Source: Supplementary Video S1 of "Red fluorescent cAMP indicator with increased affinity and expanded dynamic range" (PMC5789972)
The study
The authors build a genetically encoded red cAMP indicator by inserting circularly permuted mApple into the cAMP-binding motif of PKA regulatory subunit Iα, and test it in cultured mammalian cells and in the amoeba Dictyostelium discoideum.

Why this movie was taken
To image cAMP in the medium and in the cells at the same time. Starved D. discoideum (Ax2) cells express R-FlincA (mApple-based, brighter when cAMP rises) and iRFP (cytoplasmic volume marker to correct motion artefacts). Purified PKA RIα #7, a CFP-YFP FRET cAMP indicator, is in the medium. Left panel (green): FRET ratio of the medium, labelled extra-cellular cAMP (CFP / FRET); the ratio signal rises with cAMP. Right panel (magenta): R-FlincA/iRFP ratio of the cells, labelled intra-cellular cAMP (Apple / iRFP). Confocal, 20x objective, room temperature. The printed clock runs from 00:00 to 39:30, read as min:s, about 30 s per frame. Scale bar 100 µm.

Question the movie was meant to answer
How does cAMP in the medium and in the cells vary over space and time, and how do the two signals relate to each other?

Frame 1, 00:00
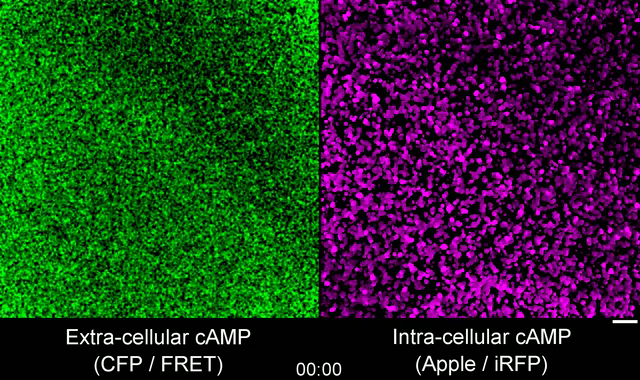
These starved Dictyostelium amoebae are a sheet of coupled cAMP relays. From other work, extracellular cAMP binds the receptor cAR1 and, through G-protein signalling, activates adenylyl cyclase ACA. The cell makes cAMP, keeps some to activate PKA and exports the rest, which stimulates its neighbours. Receptor-pathway adaptation then shuts synthesis down, while RegA inside and secreted phosphodiesterase PdsA outside clear the cAMP, so the cells can fire again. Such relays typically send waves through the population every several minutes, and cells crawl toward the source to aggregate. Here the dissolved FRET indicator reports what the cells release and R-FlincA what they hold, so the movie can test whether the two pools rise together, with a lag, or separately.

At the start the cells form a dense but still dispersed lawn, with no streams or mounds, so aggregation is not yet evident. cAMP already looks uneven: the medium's ratio is high over much of the field but falls in a broad, diffuse patch, and R-FlincA ratios are also lower in many cells in and around roughly that region. This would fit cells caught at different phases of a relay wave, but one frame cannot show propagation, and uneven illumination or indicator background could contribute.

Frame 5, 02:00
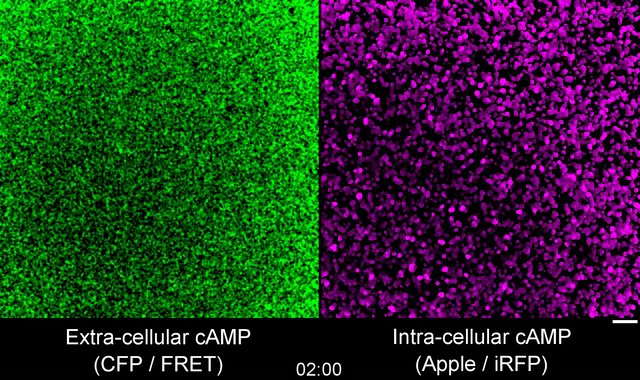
The lawn is relaying a cAMP wave toward the upper right. The low zone seen at the start is territory that has not yet fired: an oblique front of rising cAMP crosses it within about a minute, and the medium in the upper-right corner jumps last, between 01:00 and 01:30. Fixed uneven illumination cannot explain this advance, and diffusion alone should blur it, so release by successive cells is the better explanation.

R-FlincA rises in a band over the same ground. Corner cells are low until about 01:00, rising by 01:30 and clearly high by 02:00, so the internal pool fills roughly as the outside one does; at 30 s per frame a short lag cannot be excluded.

Behind the band, toward the lower left and centre, a second, separate low zone develops. Cells there lose R-FlincA signal from the first minute while the medium falls more slowly, probably because adaptation has shut off ACA, RegA is hydrolysing what remains and PdsA is clearing the medium. This loss follows the front in the same direction. Cells show no streaming yet.

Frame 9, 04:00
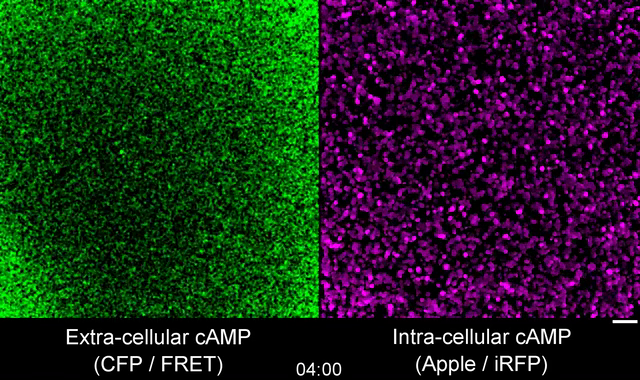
The lawn spends most of this interval clearing cAMP, then a new pulse fires in its lower-left corner. From 02:00 to 03:30 the FRET ratio sinks gradually over the centre, and R-FlincA dims last in the upper right, where the previous wave arrived last. This slow decline fits adapted cells that have stopped making cAMP while RegA and PdsA keep degrading it, and probably returns them to an excitable state. Lower-left cells, which dimmed first, already regain a little R-FlincA signal by 03:30.

Between 03:30 and 04:00 extracellular cAMP jumps in that corner, over a patch roughly 200 µm across. R-FlincA in the corner cells jumps in the same 30 s, and each reporter covers about three quarters of its eventual rise. So abrupt and shared a rise suggests cells synthesizing and releasing cAMP together, within the time resolution, but one frame cannot tell an arriving wave from a local source.

The medium's ratio at the right edge stays high while cells there dim. Slow clearance after the last wave could explain this, and part of the edge gradient may be background. Cells remain dispersed.

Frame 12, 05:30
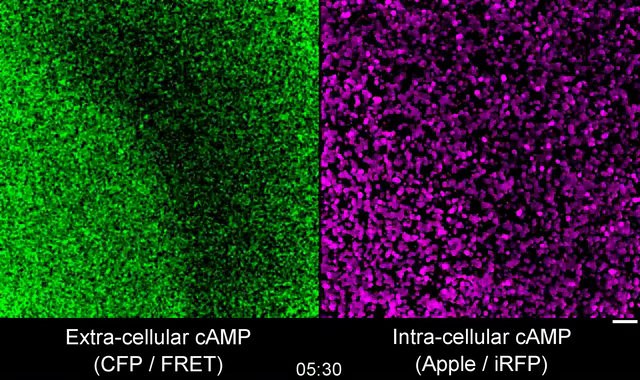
The cells are relaying a new cAMP wave from the lower-left corner toward the upper right, which resolves the earlier doubt: the 04:00 patch was the leading edge of a travelling wave, whose origin may lie outside the field. The oblique front advances at roughly 400 µm/min and keeps a fairly distinct edge with high cAMP behind it, whereas diffusion alone would slow and blur it. Cells at the front are probably binding cAMP through cAR1, activating ACA and exporting more.

R-FlincA rises in the same territory and almost in step. Corner cells are already near their maximum by 04:30, and by 05:30 they begin to dim although the medium beside them stays high. The R-FlincA border looks slightly behind the external front, but the two panels are displaced by about 55 µm, which alone makes rightward waves look some 8 s late in the cells; once that is allowed for, neither pool clearly leads. This is what a relay predicts if cells export cAMP as fast as they make it.

Ahead of the wave, the medium keeps clearing, even at the right edge, so that gradient was not all background. Cells have not begun streaming.

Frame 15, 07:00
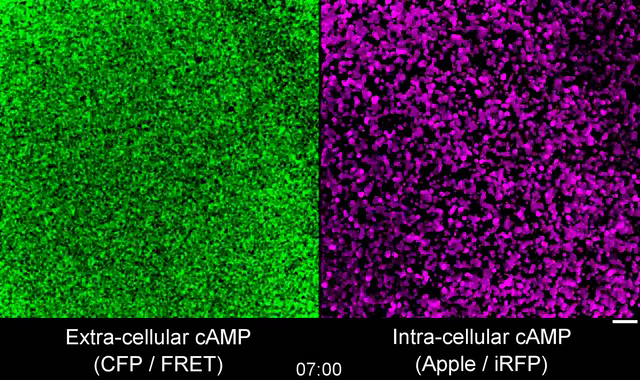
The relay wave has swept nearly the whole lawn, and the cells it reached first are already switching off. The extracellular front keeps its speed, at roughly 400 µm/min, until by 07:00 the medium's ratio is high almost everywhere except near the upper-right corner. This steady advance supports regeneration by successive cells.

R-FlincA travels with it as a band: cells toward the lower right brighten by 06:30 to 07:00, while those in the upper-right corner, where the medium has hardly begun to rise, remain dim. The two pools therefore reach each part of the lawn together, within the time resolution.

Cells in the lower-left corner dim clearly by 06:00, and the dimming spreads through the lower left by 06:30, though the medium around them is still well above its earlier low and only beginning to fall. Their pool therefore declines before the external stimulus has gone, as expected if adaptation shuts off ACA and RegA removes what remains. A higher-affinity external indicator could exaggerate this difference. Cells remain dispersed.

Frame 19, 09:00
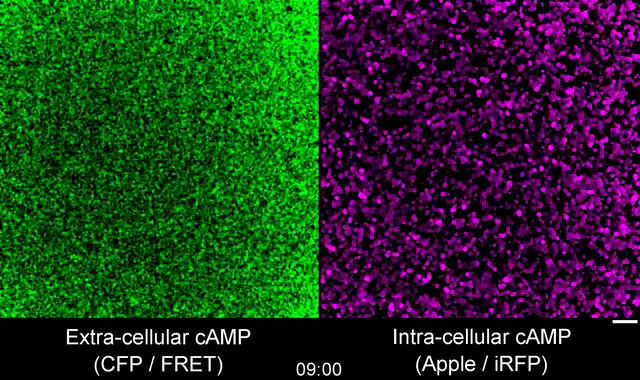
The relay wave leaves through the upper-right corner, and the lawn behind it turns to clearing cAMP. In that corner both pools begin rising by 07:30, climb steeply by 08:00, and R-FlincA is at its maximum about 08:30. The last cells reached therefore fill their own pool while the medium beside them fills, at most a few seconds behind it.

Recovery follows the same path. Cells on the left dim first, and those at the lower right fade between 08:00 and 09:00 while the medium beside them stays high, again consistent with ACA adapting before the stimulus is gone. At a given place the R-FlincA pulse lasts about 2 min, the external one closer to 4 min. The medium sinks gradually over the left and centre, taking minutes where the front took well under one, probably because PdsA must remove the released cAMP after synthesis stops.

Scattered, compact cells stay bright among dimmed neighbours; they may be less responsive or have a higher baseline ratio. Cells have not begun streaming.

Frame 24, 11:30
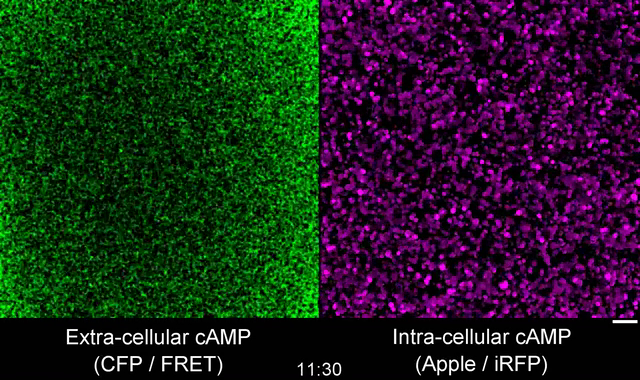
The lawn spends this interval recovering, with no new relay front crossing it. Extracellular cAMP keeps sinking smoothly, and the high zone left by the departing wave shrinks to a strip along the right edge by 11:30. This gradual loss fits PdsA degrading cAMP faster than adapted cells release it, though diffusion into the medium above could contribute. The remaining higher ratio along both side edges may partly be uneven background, but by 11:30 the medium along the lower left rim rises slightly again, which may be the edge of another pulse.

Cells in the upper-right corner, the last to fire, lose their R-FlincA signal mostly between 09:00 and 10:30, while the medium beside them is still high. They therefore repeat the early intracellular shutoff seen elsewhere. Cells toward the left and bottom, which dimmed first, look slightly brighter by 11:30, perhaps a slow return toward baseline, but the change is small.

Nearly eight minutes have passed since the last front entered the lower-left corner, so the next wave has not followed at a shorter interval. Cells remain dispersed, without streams.

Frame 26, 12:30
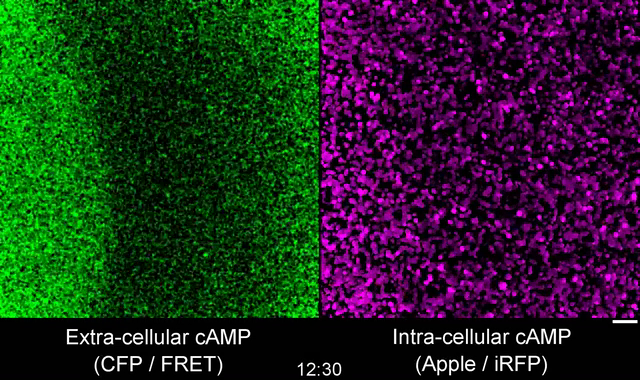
The lawn fires again: a new relay wave enters along the left side, showing that cells there have regained excitability. The FRET ratio at that edge is low at 11:30 except for a faint rim lower down. By 12:00 a high-cAMP strip lines the edge, and by 12:30 it reaches about 400 µm into the field. The front covers roughly 200 µm in 30 s, close to the previous wave's speed. In the lower left, about 8 min separate successive fronts, somewhat longer than the 5 to 6 min reported for early aggregation (PMC6345914). This front runs more nearly vertically, so the wave's source or path outside the field may have changed.

R-FlincA in cells along the edge is already close to its maximum by 12:00, and the bright band widens with the front by 12:30, so both pools again rise within the same 30 s step. Ahead, the medium keeps clearing, including at the right edge, which probably helps cells there regain sensitivity. Cells show no streams.

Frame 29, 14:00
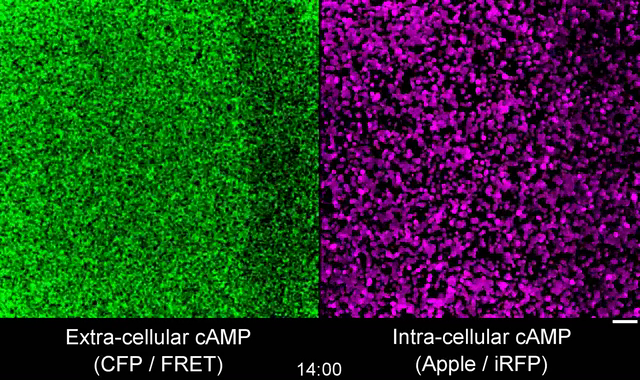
The second relay wave is crossing the lawn at a steady pace. The extracellular front advances about 200 µm in each 30 s step, a little over 400 µm/min, without obviously slowing or blurring, so newly excitable cells are probably regenerating it as they did the first wave. Its nearly straight shape suggests a distant or broad source.

Cells again fill their internal pool at the front. The border of strong R-FlincA signal seems to trail the medium's rise, but most of that gap is the displacement between the panels; the remaining lag is only about 5 s, too short to resolve firmly at 30 s per frame. By 14:00 cells along the left edge, which fired first, are dimming while cAMP around them remains high, repeating the early shutoff expected from ACA adaptation.

Ahead of the front, the medium keeps clearing and upper-right cells stay low in R-FlincA. Cells remain dispersed.

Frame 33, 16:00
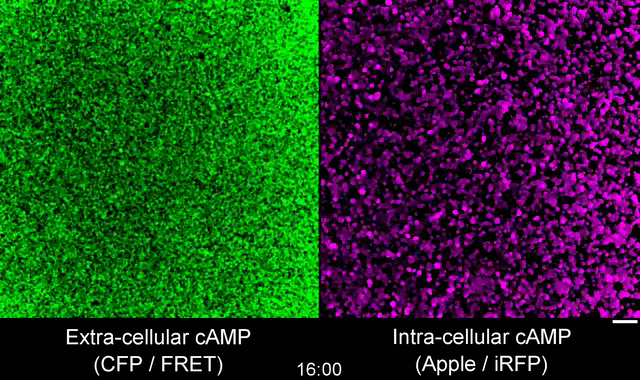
The second relay wave completes its crossing, and the lawn behind it switches from making cAMP to clearing it. The extracellular front reaches the right edge at about 14:30, when most of the cells there are only beginning to brighten in R-FlincA; they are clearly bright by 15:00. Allowing for the displacement between the panels, these cells follow the medium by under 10 s. Both pools there keep rising until about 15:30, which suggests that the cells' own export adds to the cAMP that triggered them.

Intracellular shutoff follows the front's path: left-hand cells dim first, and by 16:00 the decline has spread through the centre, while right-hand cells are still mostly bright. This repeat of the first wave's order fits local adaptation of ACA plus RegA activity.

The medium clears more slowly, probably through PdsA. It is now lowest left of centre rather than at the left edge, which fired first, so some edge signal probably is uneven background. Cells remain dispersed.

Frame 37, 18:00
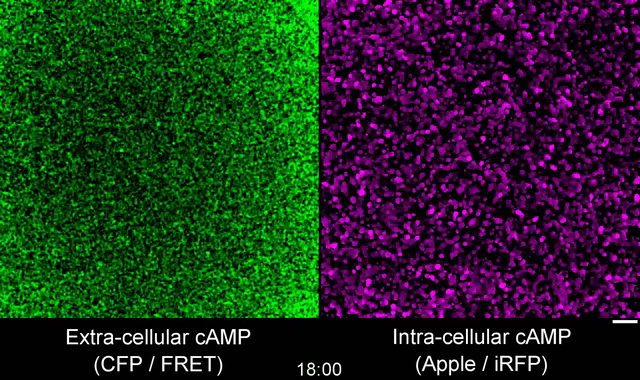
The lawn is clearing the second wave, with no new front entering, about six minutes after the last one reached the left edge. Cells on the right, the last to fire, lose most of their R-FlincA signal between 16:00 and 17:30, most clearly toward the upper right, while the medium beside them stays high. The shutoff has now crossed the whole lawn in the order the cells fired, as in the first wave, which fits each cell adapting on its own schedule.

Extracellular cAMP sinks smoothly over the left and centre, and its high zone shrinks to a strip along the right edge. PdsA is probably outpacing the residual release, which should help cells recover sensitivity.

Cells on the left brighten slightly and gradually from about 16:00 to 18:00, resembling the weak rise seen before the second wave. Right-hand cells are still dimming meanwhile, so a focus shift alone does not explain it, although slightly sharper cells at 18:00 may add a little. A partial return of ACA activity as cells leave adaptation is one possibility. Cells remain dispersed.

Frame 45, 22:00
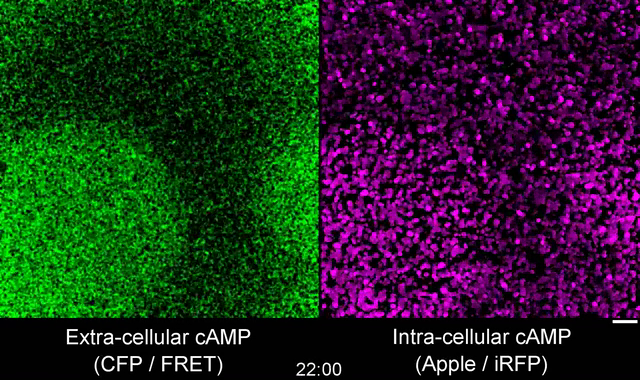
After clearing the second wave, the lawn starts a third from a focus inside the field, in its lower left. The medium keeps falling until 20:30, and the weak R-FlincA recovery on the left fades again, so it was not a steady climb to firing. At 20:30 cells at the coming focus brighten slightly. By 21:00 a small patch about 200 µm across, clear of the left edge, is high in both pools, with low medium all around it. No outside wave is seen feeding it, so a local group of cells probably fired first, about 9 min after the second wave reached this side.

The patch then grows as a rounded domain, over 500 µm across by 21:30. Its rim moves outward 150 to 240 µm in each 30 s step, near 400 µm/min, so neighbouring cells are probably relaying it. R-FlincA brightens across almost the same domain, and neither pool clearly leads along the rim.

A second active zone appears on the lower right edge. R-FlincA is rising there by 21:30 and both pools are high by 22:00, from a wave entering or another focus at the border. Between the two zones, the medium stays low and cells dimmer. Cells remain dispersed.

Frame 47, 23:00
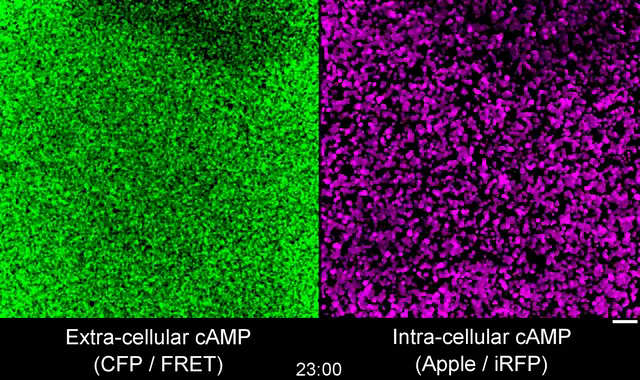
Two relay fronts meet and merge, leaving only the top of the lawn still to fire. The left-hand domain keeps advancing at roughly 400 µm/min or slightly faster, and by 22:30 it has nearly joined the zone from the right, with just a dim seam between them. By 23:00 the seam is gone, and extracellular cAMP is low only toward the top, right of centre. No separate front is seen emerging beyond the meeting line. That fits mutual annihilation: each wave would run into cells that have just fired and are probably adapted, although uniformly high cAMP could hide a weak continuation. In other work, a light-triggered circular cAMP wave likewise fused with oncoming waves (PMC10027319).

R-FlincA fills in across the former gap by 23:00. Cells toward the upper right stay dim where the medium is still mostly low, so the two pools again mark the same unfired territory. In the lower left, where this wave began, cells start to dim while extracellular cAMP remains high, repeating the early shutoff. Cells remain dispersed.

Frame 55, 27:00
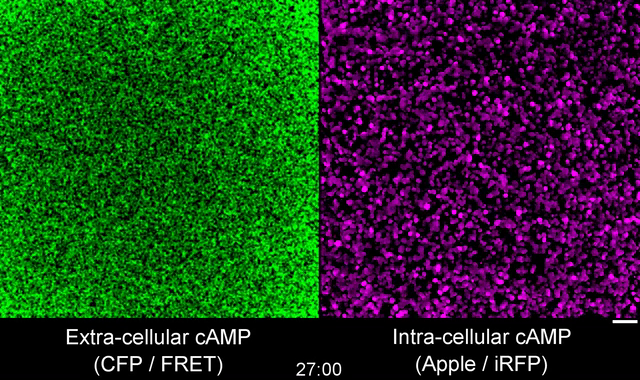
The third wave finishes, and the lawn returns to clearing cAMP, more slowly than before. The last low zone, along the top, fills by 23:30, and R-FlincA rises in the cells there; no front emerges beyond the earlier meeting line, which still fits mutual annihilation.

Shutoff again follows firing order. Cells toward the left and centre are dim by 24:30 to 25:00, when those along the top are still bright, and the top fades by about 25:30. The medium stays high throughout, so the intracellular pool again falls first, as ACA adaptation plus RegA would predict. Four minutes after the local front, the medium still holds about 80% of its peak ratio, against about 65% after the first two waves, while the cells shut off as fast as ever. PdsA may be removing cAMP less effectively or residual release may be higher, but drift in the dissolved indicator could look the same.

From about 26:00, many cells on the left and below regain a little R-FlincA signal although the medium keeps falling. This weak rise now follows all three waves and comes first where cells fired first, making a focus artefact alone unlikely; basal synthesis recovering from adaptation is one possibility. Cells remain dispersed.

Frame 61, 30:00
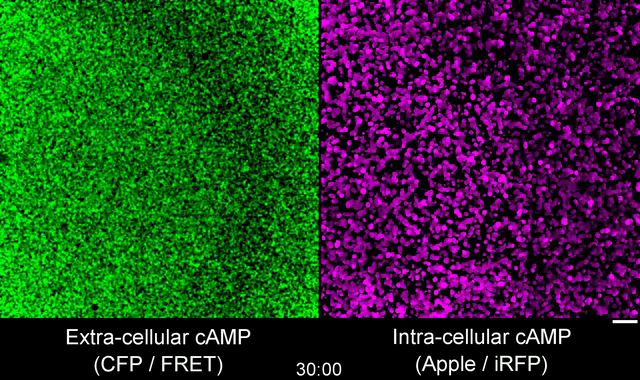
The lawn launches a fourth relay wave, again from the lower left, so this area now leads repeatedly. The medium keeps clearing until about 28:00, but over most of the field it does not fall to the low ratio reached before the third wave, so cells fire here against a higher external background, unless the indicator has drifted. By 28:30 a high-cAMP domain reaches roughly 300 µm in from the left edge, and by 30:00 it covers the left two-thirds of the field. The front advances at a little over 400 µm/min, so the relay has not slowed. Fronts here have been some 7 to 9 min apart.

A group of cells about 200 µm long beside the left edge brightens in R-FlincA at 28:00, to about three quarters of its coming peak, while the medium there has hardly risen. Internal cAMP thus leads at the start of this wave. Self-firing pacemaker cells would do this, but the group touches the border, so a wave arriving from just outside the field remains possible. Farther along, the two pools rise together.

Ahead of the front, right-hand cells stay dim and even the right edge of the medium clears. No second front enters there this time. Cells remain dispersed.

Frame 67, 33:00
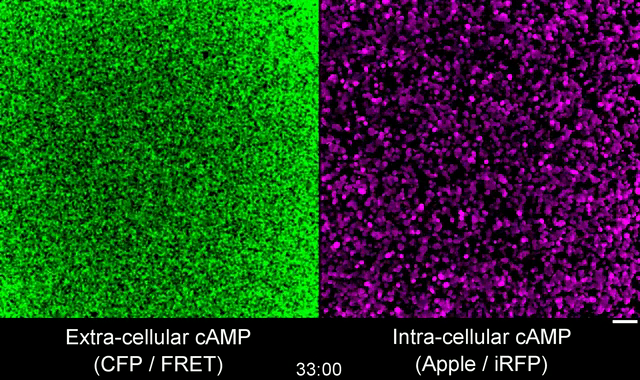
The fourth relay wave runs across to the right edge unopposed, unlike the third, and the lawn turns again from making cAMP to clearing it. Extracellular cAMP is high almost everywhere by 31:00 except in the upper-right corner, where the medium has not yet risen and cells are still low in R-FlincA. Both pools jump there by 31:30, so the last cells fill as the front reaches them, at most a few seconds behind the medium. The medium along the right edge keeps rising until about 31:30 to 32:00, when R-FlincA there is also at its highest, probably because those cells add their own export.

Left-hand cells dim from about 31:00 to 31:30 while cAMP around them remains fairly high. The decline passes through the centre and reaches most right-hand cells by 33:00. Those cells held a strong signal for only about 2 min, which fits ACA adaptation with RegA ending each pulse. The medium falls more slowly, lowest left of centre, and stays high at the right, as expected if PdsA is still catching up.

Despite four waves, cells have not begun streaming.

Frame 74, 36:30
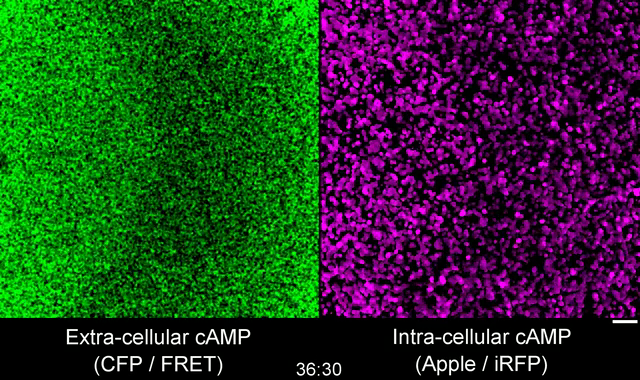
The lawn launches a fifth relay wave from the left edge, about 7 min after the fourth, before the far side has finished clearing the last one. Until about 35:00 extracellular cAMP sinks through the centre and R-FlincA stays mostly low, with a slight rise by 35:00 in cells on the left. At 35:30 the medium rises in a rounded patch about 200 µm deep, midway along that edge. By 36:30 the front is about 600 µm in and spans the field's height, again near 400 µm/min, so successive cells are probably regenerating it.

R-FlincA brightens beside the patch by 35:30, and its border then follows the external front within about one frame. The focus lies higher than the previous lower-left starts, so the pacemaker may have shifted or may sit outside the field. Ahead, right-hand cells stay dim while the medium there finally clears, probably through PdsA, as their excitability returns. Cells remain dispersed.

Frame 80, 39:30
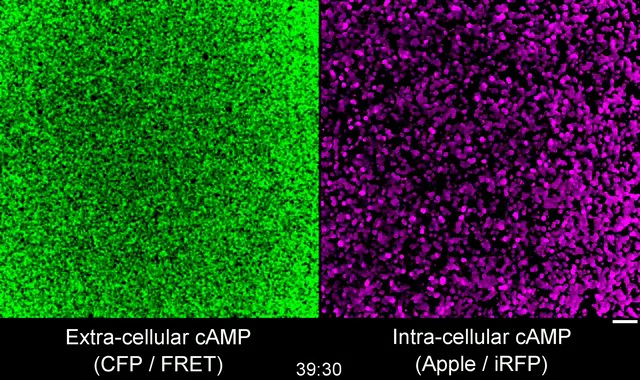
The fifth relay wave crosses to the right edge, and the lawn behind it is already switching off as the movie ends. By 37:30 extracellular cAMP is low only near the right side, where cells are still dim in R-FlincA. The front enters the last strip by 38:00, and by 38:30 both the medium and the cells there are clearly high, so the two pools rise together. Both are highest along that edge at about 39:00, probably with the cells' own export adding to the medium.

Left-hand cells dim from about 37:30 while cAMP around them is still high. The decline reaches the centre by 39:00 to 39:30, consistent with ACA adaptation and RegA. The medium falls more slowly, probably awaiting PdsA.

Across five waves, the two pools rise together to within about 10 s in most places, but the internal pool falls first, after about 2 min against 4 min or more outside; differing probe affinities could shape that offset. Cells never form streams, so relay here runs without visible aggregation.

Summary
Starved Dictyostelium cells act as a coupled excitable lawn. From other work, extracellular cAMP binds cAR1 and activates ACA; cells export the new cAMP to excite their neighbours, then adapt while RegA and extracellular phosphodiesterase clear it (PMC10865387). The movie shows the cAMP dynamics, not these proteins. It opens with an earlier wave finishing its run to the upper right (00:00–02:00). Five fronts then start at or near the left side, at about 04:00, 11:30–12:00, 21:00, 28:00–28:30 and 35:30, some 7–9 min apart. The third starts from a focus inside the field. Fronts advance at roughly 400 µm/min without obvious slowing, which suggests regeneration by successive cells rather than diffusion alone. The third merges with another front from the lower right edge (22:00–23:00), and neither visibly emerges beyond the meeting line. After each wave, R-FlincA falls within about 2 min in the order cells fired, and the medium clears more slowly. From the third wave on, the medium clears less completely. Cells remain dispersed to 39:30, without streams or mounds.

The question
The movie answers this clearly for space and partly for timing. Both pools oscillate as travelling waves over the same territory and rise together: in most places they reach half-height within about 10 s of each other, and neither consistently leads. Rightward waves seem to reach the cells late mainly because the two panels are displaced by about 55 µm. At the start of some waves the internal pool leads, most clearly at 28:00. The pools separate on the way down: the R-FlincA pulse lasts about 2 min, the external one about 4 min or more, so at 16:00 and 39:30 left-hand and central cells have dimmed while the medium clears later. Frames 30 s apart, unequal probe affinities, uneven background and uncalibrated ratios prevent exact lags or concentrations. Correlation also cannot prove which pool drives the other.

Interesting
First, R-FlincA brightens slightly at the third wave's focus at 20:30, and strongly in a small group at the left edge at 28:00, before the medium there clearly rises. This would fit pacemaker cells firing on their own. Confidence is moderate for 28:00 and low for 20:30. A separate weak rebound follows each wave, about 4 min after the local peak and in firing order, so focus alone does not explain it; before the third wave it fades, so it is not simply a ramp to firing. Faster single-cell imaging over a wider field, with a cAMP-insensitive R-FlincA control, would test both.

Second, the colliding fronts at 22:30–23:00 seem to annihilate, implying refractory cells behind each. Confidence is moderate, since high cAMP could hide a weak continuation; in other work, triggered waves also fuse with oncoming ones (PMC10027319). Uncaging cAMP at set delays behind a front would measure the refractory period.

Third, five waves produce no visible streaming. The absence is fairly certain, its cause is not. Elsewhere, aggregation begins as waves become more frequent (PMC10027319), and early aggregation runs at 5–6 min per cycle (PMC6345914), so the 7–9 min intervals could mean an early stage. Crowding, shifting origins or cAMP buffering by the dissolved indicator are also possible. The slower clearing after the third wave may reflect weaker degradation, more release or indicator drift. Longer imaging, cell tracking, varied density or indicator concentration, and a cell-free indicator control would separate these.

